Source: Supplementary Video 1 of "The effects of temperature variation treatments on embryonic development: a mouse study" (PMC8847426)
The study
The authors thaw frozen 1-cell hybrid mouse embryos (B6C3F1 x B6D2F1) and culture them individually in microwells of a time-lapse incubator (EmbryoScope) under three regimes: T1, 37 °C by day and 35.5 °C by night; T2, 38.5 °C by day and 37 °C by night; control, constant 37 °C. They compare division timing, blastocyst grade, gene expression and amino acids in the medium.

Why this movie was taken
It illustrates early, pre-compaction development. Two embryos are shown side by side, one per well, in unstained transmitted light with no fluorescent marker. Left (Well 3) is labelled both "T2 (38.5/37 °C)" and "Control (37 °C)"; which group that embryo came from is unclear. Right (Well 11) is labelled T1 (37/35.5 °C). Images were captured every 15 min; the clock in each panel is in hours, from 2.0 h to 43.0 h. No scale is given.

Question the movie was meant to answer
Does the temperature regime affect the timing of the early cell divisions, and if so, how?

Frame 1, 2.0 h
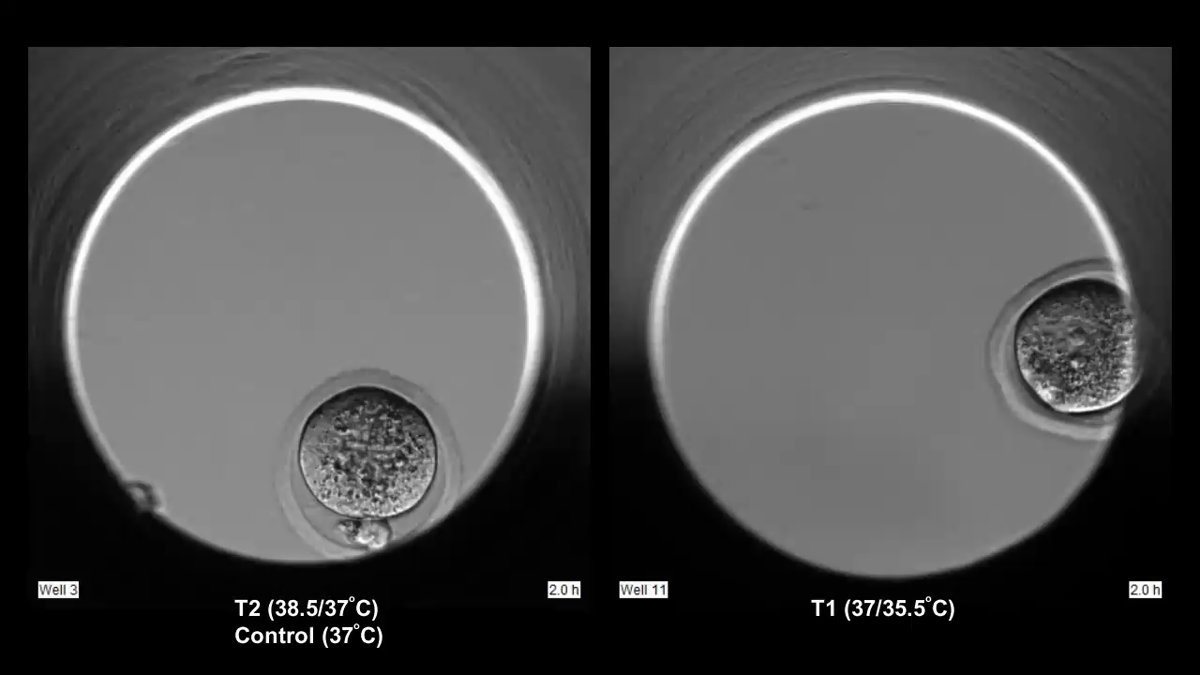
Each well holds a one-cell mouse embryo, a fertilised egg enclosed in its zona pellucida, the glycoprotein coat that will hold the daughter cells together. Cleavage partitions this large cytoplasm without growth. In mouse embryos generally, maternal mRNA and protein drive the first division, the major wave of genome activation comes at the two-cell stage, and that second cycle is long, close to a day, before faster divisions lead to compaction at about eight cells. Cyclin-CDK1 activation, DNA replication, transcription and mitochondrial metabolism all depend on temperature, so a cooler regime should plausibly lengthen cycles. The experiment asks whether small day-night shifts do so, though one embryo per side can only illustrate this.

At 2.0 h neither zygote has cleaved: each is a single cell with no furrow, filling most of an intact zona, which suggests that both regained their volume after thawing. The Well 3 zygote is nearly round and has small bodies in its perivitelline space, probably polar bodies, perhaps fragmented. The T1 zygote, partly hidden by the well wall, is flattened along one side. Near its centre is a faint rounded structure about a tenth of the cell's width, too small for a whole pronucleus and more probably the large nucleolus precursor body that mouse pronuclei usually contain (PMC6101414). Granular cytoplasm obscures pronuclei in Well 3, so the two cell-cycle stages cannot be matched precisely.

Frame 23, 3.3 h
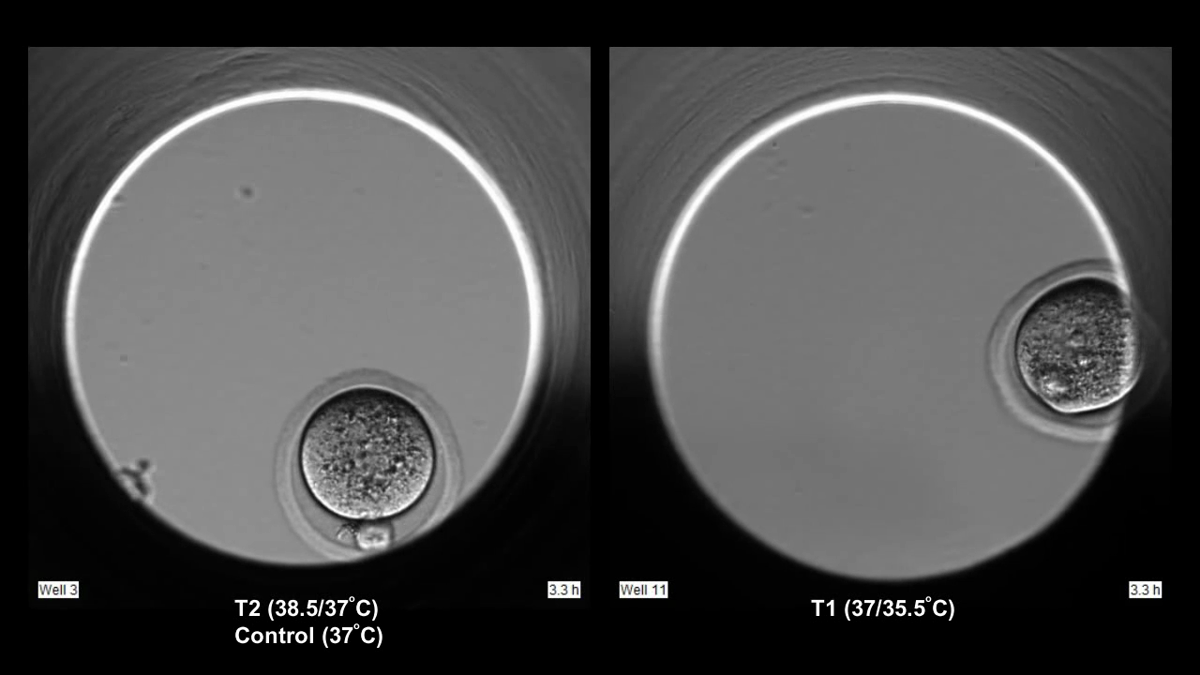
Both embryos are still zygotes, each a single cell with no cleavage furrow, so in neither has cytokinesis begun in this 1.3 h. Interphase or early mitosis would look much the same from outside. In mouse zygotes generally, the two pronuclei replicate their DNA and move together before cyclin B-CDK1 dissolves their envelopes and a spindle forms.

The granules of the Well 3 cytoplasm keep changing places, probably organelles moving along the cytoskeleton, but the overall coarseness of the cytoplasm stays the same. No pronucleus can be followed in it, so nuclear envelope breakdown cannot be timed. The T1 embryo still shows the faint central rounded structure and keeps its flattened side, so its pronucleus has probably not dissolved and its cortex has not yet rounded up for mitosis. The brighter body beside the Well 3 zygote shifts and changes shape but stays in the perivitelline space next to its grainier neighbour, as polar bodies would. No temperature-related difference in timing can be read yet.

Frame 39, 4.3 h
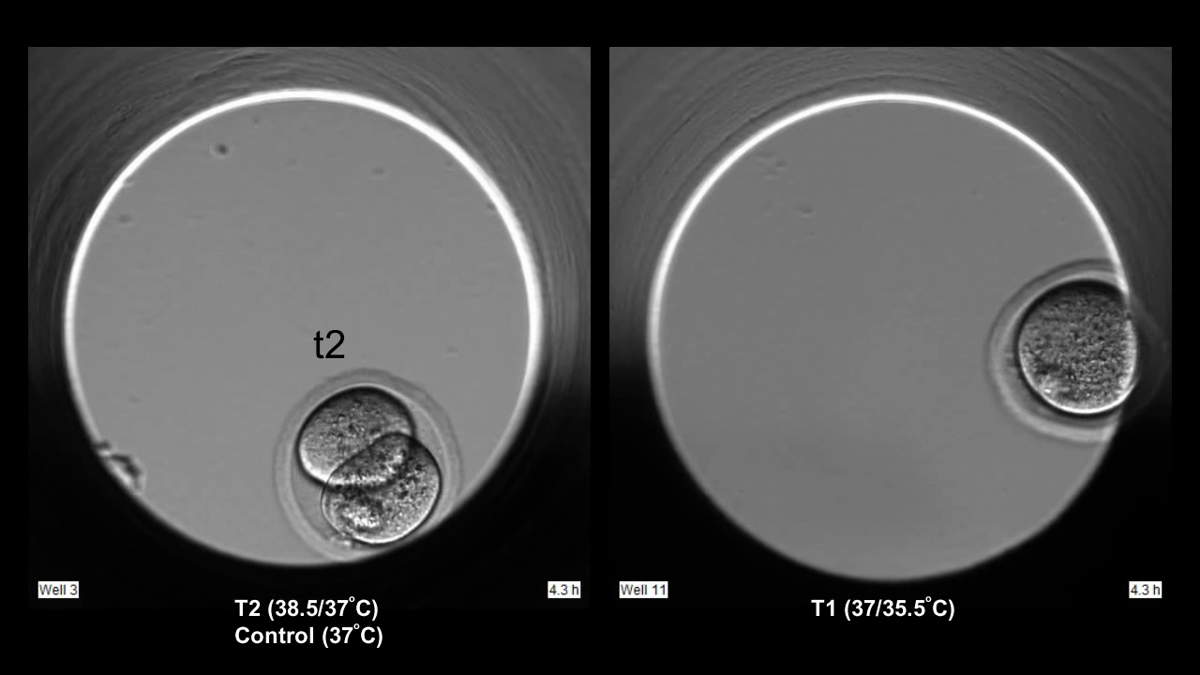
The Well 3 zygote completes its first cleavage: still one round cell at 4.1 h, it is two similar-sized, partly overlapping blastomeres by 4.3 h, the time marked t2. An actomyosin ring probably pinched it at the spindle midzone, fast enough for furrowing to fall between successive 15-min images. The daughters share the old volume within the unchanged zona, and one now overlaps the brighter of the presumed polar bodies. Since first mitosis in mouse zygotes lasts about 90 to 120 min (PMC5575289), this embryo was probably already in mitosis at 3.3 h, which may explain why no pronucleus could be followed.

The T1 zygote probably enters mitosis in this interval. Its central rounded structure is still there at 3.5 h and gone at 3.6 h, and in that same step its flattened side bulges out so the cell becomes nearly circular, while its cytoplasm grows more even. Pronuclear envelope breakdown together with mitotic rounding explains all three, and a mere focus shift would not change the cell's outline. T1 is therefore later, but temperature cannot be separated from unequal cell-cycle stages at thaw.

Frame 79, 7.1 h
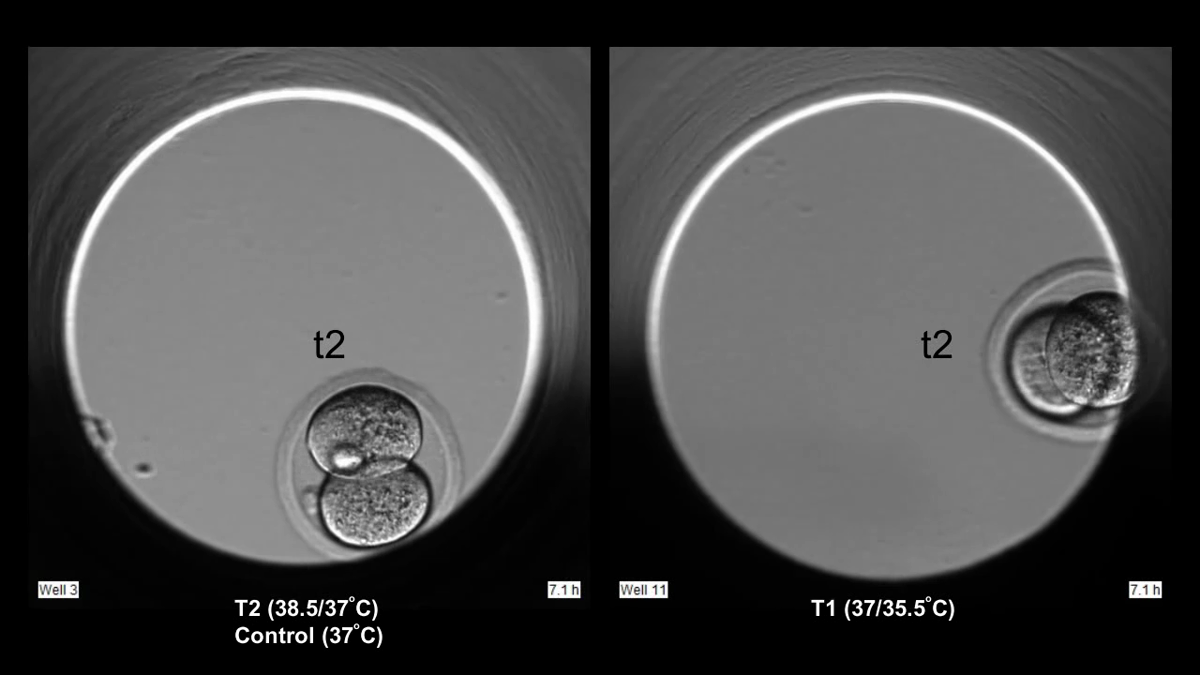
The T1 zygote now completes its first cleavage: still one round cell at 5.0 h, it is indented by a furrow that cuts deeper on one side at 5.1 h and is two similar-sized blastomeres by 5.3 h, marked t2. It furrows about 1.4 to 1.6 h after its pronucleus apparently dissolved, a normal length for a first mitosis in mouse zygotes (PMC5575289), so cooler culture did not obviously prolong this step. Its lag of about 1 h behind Well 3 could reflect slower progress beforehand or simply a later stage at thaw.

T1's daughters start out elongated, then round up and overlap more by 7.1 h, as the cortex probably relaxes after cytokinesis and the cells resettle inside the zona. Well 3's blastomeres likewise shift from obliquely overlapping to nearly end to end. As they do, the bright body that lay beside the zygote slides past one daughter and lodges at the junction by 5.3 h, while its fainter partner stays beside the cells, so both are probably polar bodies carried along by the division. Neither embryo divides again. Both are probably early in the long second cycle, when major genome activation usually occurs, but transmitted light cannot show it.

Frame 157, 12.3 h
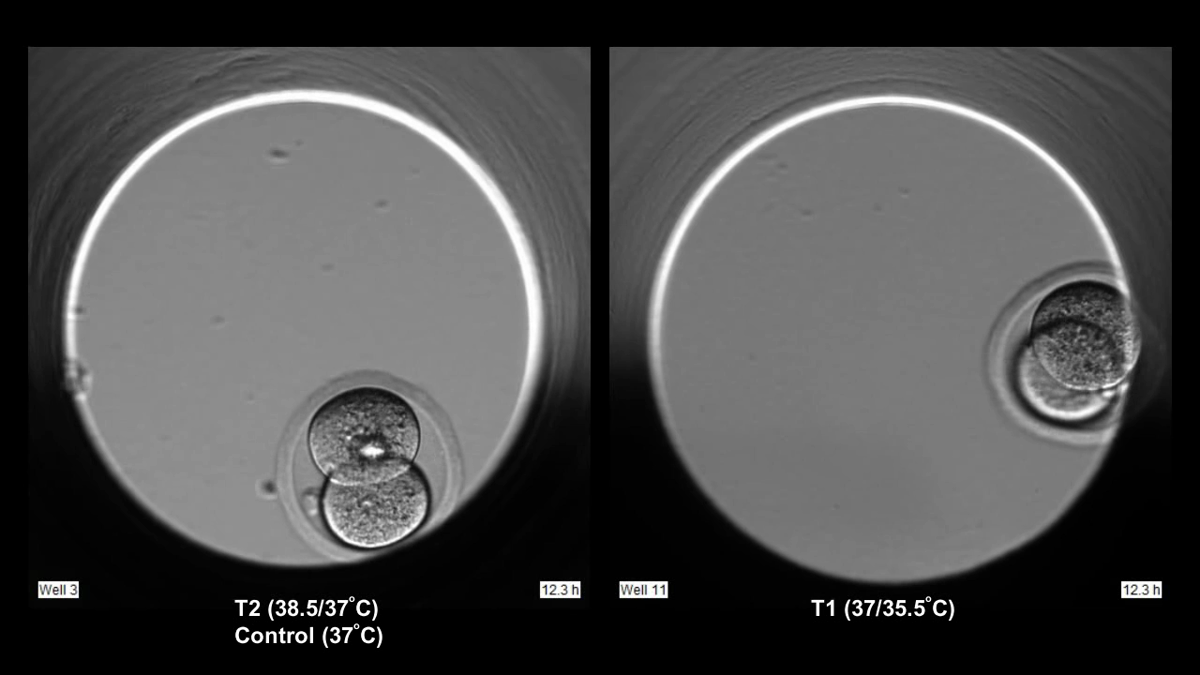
Both embryos stay at two cells throughout these 5.2 h, about 8 h after cleavage in Well 3 and 7 h in T1, which fits the long second cycle. In mouse embryos generally, G1 and S phase here are short and G2 is long, so both are probably finishing DNA replication or entering G2 as embryonic transcription builds up. Neither can be staged by eye, and no temperature effect on this cycle can be read before the next division.

The T1 pair turns inside its zona, mostly before about 9.6 h, then nearly settles. The daughters are not yet tightly adhered and can roll in the perivitelline space, so this is probably passive resettling. The turn reveals small bodies beside them, likely polar bodies. Well 3's blastomeres hardly move, but the bright body slides toward the middle of their junction and becomes a smaller, irregular glint. It may be a degenerating polar body, though tilting could look similar.

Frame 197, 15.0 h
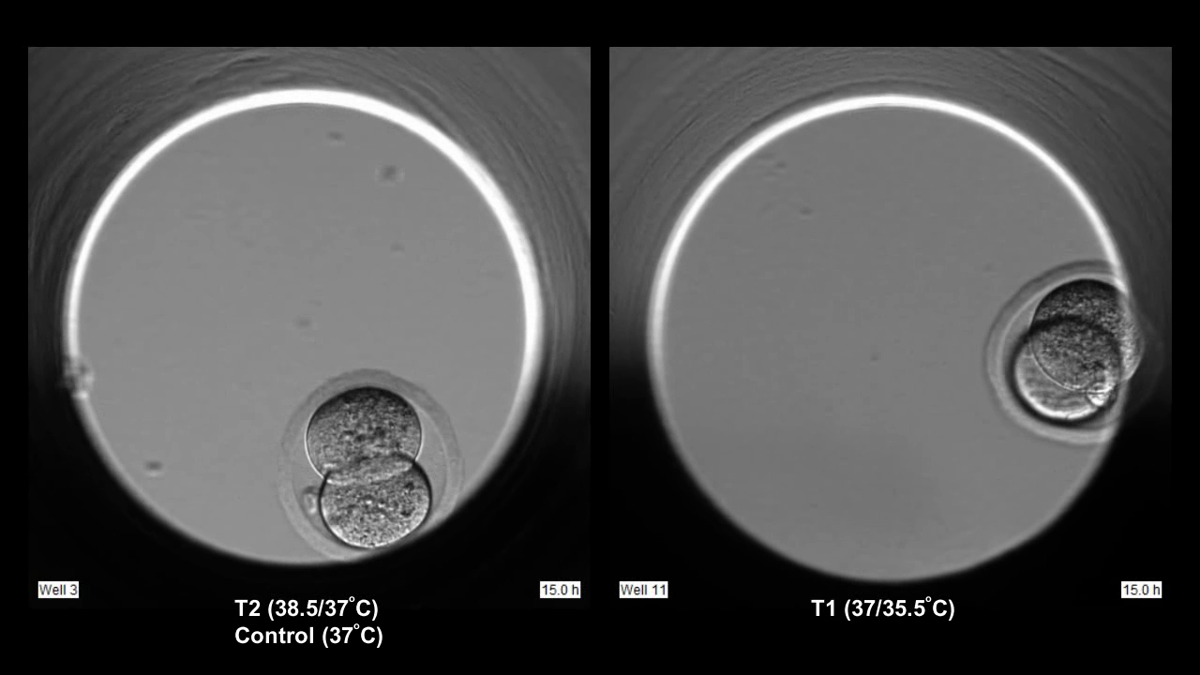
Both embryos remain in the long second cycle, still two blastomeres each about 10.7 h after first cleavage in Well 3 and about 10 h in T1. No furrow forms and all four cells stay smooth and rounded, so none has visibly entered mitosis. In mouse embryos generally, this stage is G2, when embryonic transcripts replace degraded maternal ones. Both are probably there, but the granular cytoplasm hides their nuclei, and no temperature effect can be read yet.

Well 3's glint keeps its full brightness to 13.8 h, then vanishes within one 15-min step, leaving a faint patch in the same place by 14.0 h. The blastomeres barely move and the small body beside them stays. A polar body shrinking gradually would have dimmed over several images, so the bright polar body more probably tipped slightly or sank behind the blastomere and stopped focusing light, although a sudden collapse is not excluded. T1's pair shifts slightly between about 13.1 and 13.7 h, bringing small bodies near the junction into clearer view, so the cells can still resettle within the zona.

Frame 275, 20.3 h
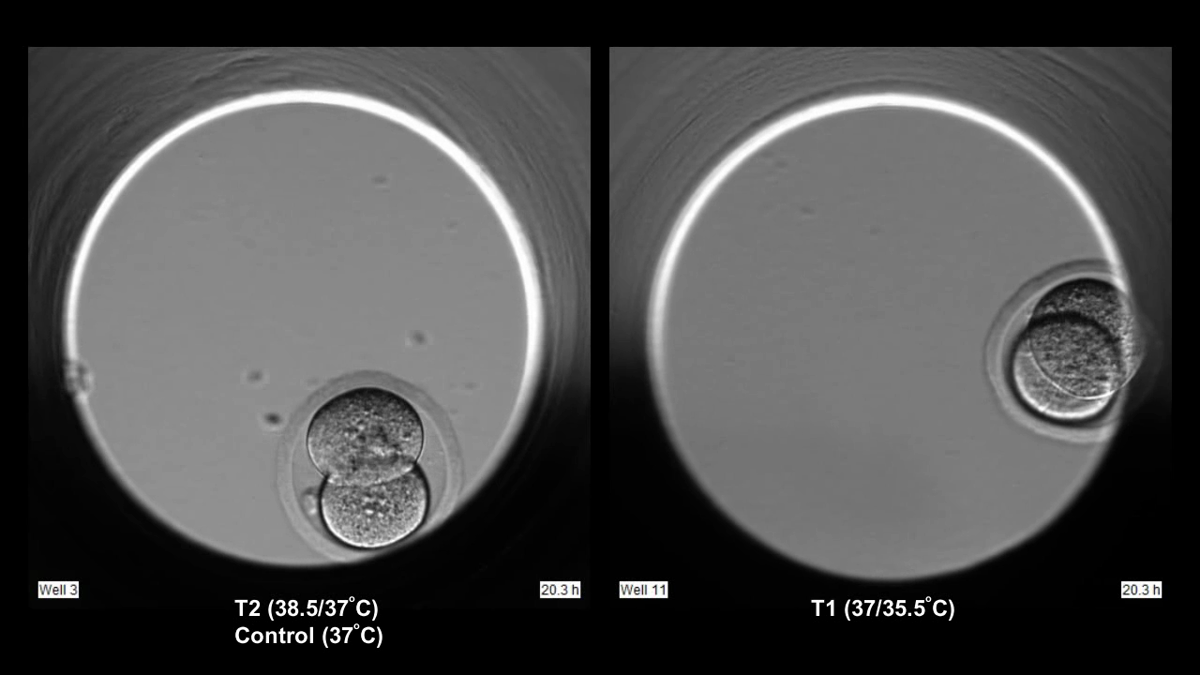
Both embryos are still in the second cell cycle, with two blastomeres each about 16 h after first cleavage in Well 3 and about 15 h in T1. In mouse embryos generally, this cycle lasts roughly 18 to 22 h and most of it is G2, so both are probably in late G2. At this point embryonic transcripts are supporting development, and cyclin B-CDK1 must be activated before mitosis. All four cells remain smooth, with no furrow or elongation, so neither embryo is overdue and temperature has produced no readable difference in this cycle.

The cell interior is not static. In Well 3's lower blastomere, several bright granules become conspicuous near the centre from about 17 h, while the surrounding cytoplasm stays as grainy as before. Their central place suggests nucleolus precursor bodies inside an interphase nucleus, though organelles gathered around the nucleus, or a slight tilt, could look similar. The small body beside the junction persists, as a polar body would. T1's pair resettles slightly and its small bodies become hard to see, probably hidden by the overlapping cells rather than lost.

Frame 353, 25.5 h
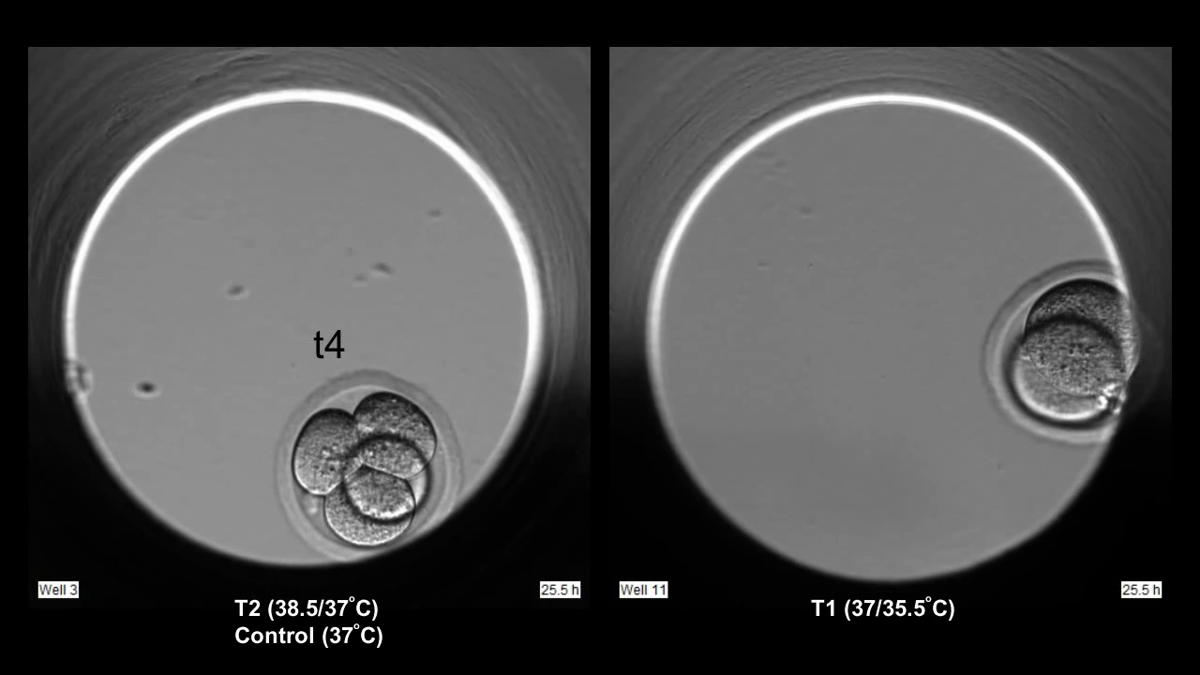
The Well 3 embryo ends its long second cycle, passing briefly through three cells: still two at 22.3 h, its upper blastomere has divided at 22.5 h (t3) and the lower one by 22.6 h (t4), about 18.3 h after first cleavage. The nuclear signs follow the same order. Round bodies in the centre of the upper cell are clear at 21.3 h and gone by 21.6 h, and the lower cell's central granules disappear by 21.8 h, leaving even cytoplasm in both. That fits nuclear envelope breakdown and loss of nucleolar bodies, 0.7 to 1.2 h before cleavage, close to the usual second mitosis of about an hour (PMC5575289). One daughter pair lies side by side and the other overlaps in depth, so the division planes probably differed or the cells shifted to pack compactly inside the zona. The arrangement then barely changes.

The T1 embryo still shows only two cells at 25.5 h, just over 20 h after first cleavage. Its lag has grown from about 1 h to at least 2.9 h, so stage at thaw alone no longer explains it. Cooler culture could have slowed this cycle, but so could differences between individual embryos. Bright small bodies reappear beside its junction, supporting the view that they were hidden.

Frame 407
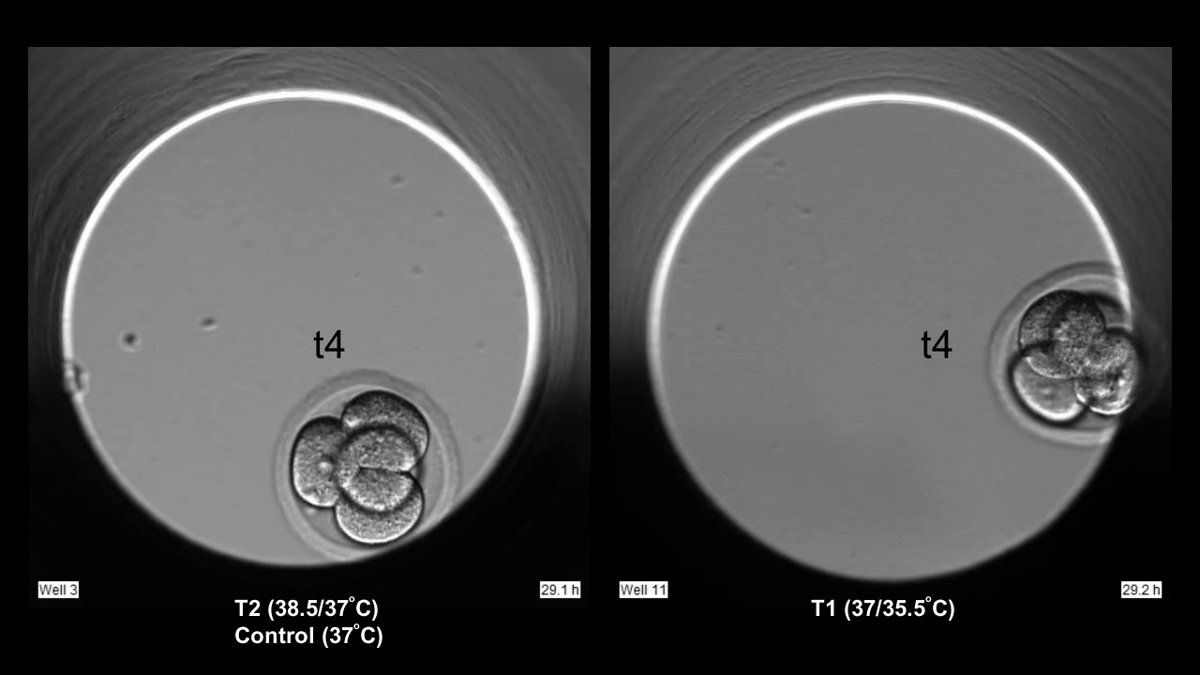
The T1 embryo now ends its second cycle, and its two blastomeres divide slightly out of step: the one lying deeper cleaves between 25.8 and 26.0 h, giving a brief three-cell stage (t3), and its sister is furrowed by 26.3 h and fully divided by 26.5 h (t4). Each blastomere enters mitosis on its own CDK1 switch, so a sub-hour offset between sisters is normal in mouse embryos, and Well 3's sisters were offset too, by about one image.

T1's second cycle lasted about 21 h, against about 18.3 h in Well 3, so its lag has widened from about 1 h to nearly 4 h. Slower replication, transcription or CDK1 activation in cooler culture could explain this, and mouse embryos kept at 35 °C for their first day also took longer over the second cycle (PMC12028014), but one embryo per side cannot exclude individual variation.

T1's daughters then round up and shift into a compact, overlapping cluster. Well 3 stays at four cells, 6.5 h after t4, with its blastomeres only resettling slightly. In mouse embryos generally, this third cycle takes about 10 to 12 h, so no division is overdue. Distinct cell outlines show that neither embryo has compacted.

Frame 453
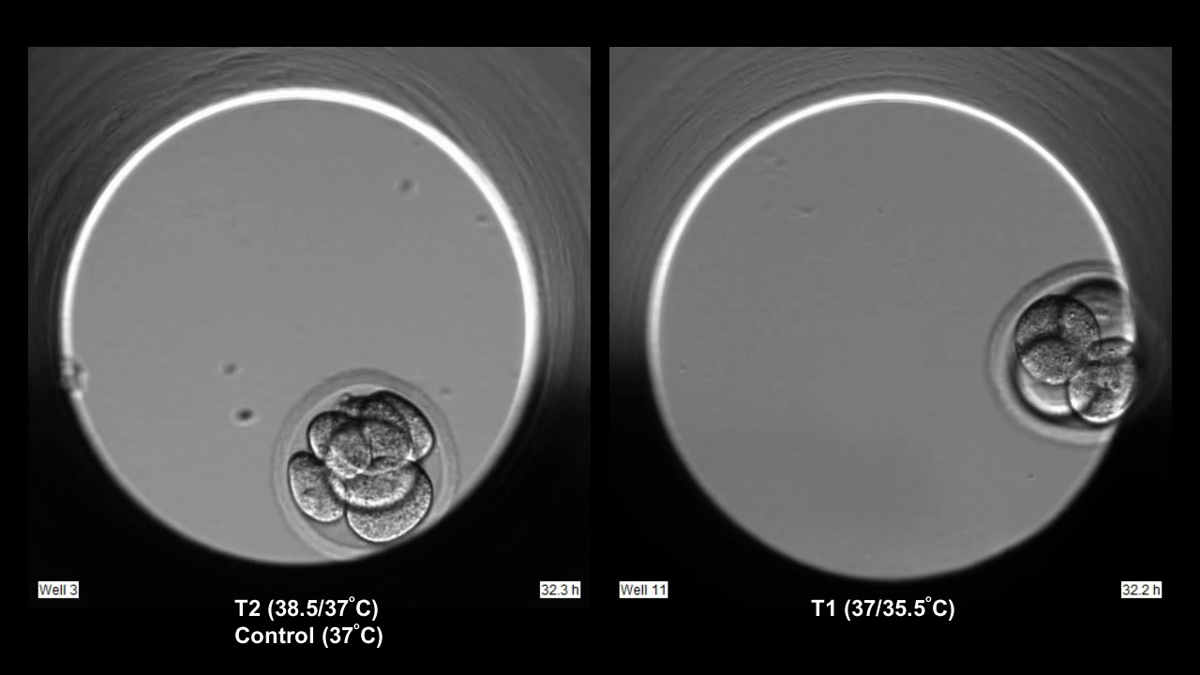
The Well 3 embryo leaves its third cell cycle: still four cells at 32.0 h, it starts dividing at 32.1 h and has at least five, probably six, cells by 32.3 h, marked t5. Overlap prevents an exact count. The upper blastomere cleaves first and the left one follows within an image, while the two lower cells still look large and undivided, so division is slightly out of step. The cycle lasted about 9.5 h to this point, roughly half the second. In mouse embryos generally, the long G2 of genome activation is not repeated, and each cleavage halves cell volume without growth.

The blastomeres moved only slightly in the preceding hours, then rearranged with division, probably as mitotic rounding and furrowing repacked them inside the zona. Outlines remain distinct, so compaction has not begun.

T1's cells slide gradually over one another, with no clear new furrow, so the extra contours probably reflect overlap of four cells. At just under 6 h after t4, they are not overdue, and temperature's effect on this cycle cannot yet be read.

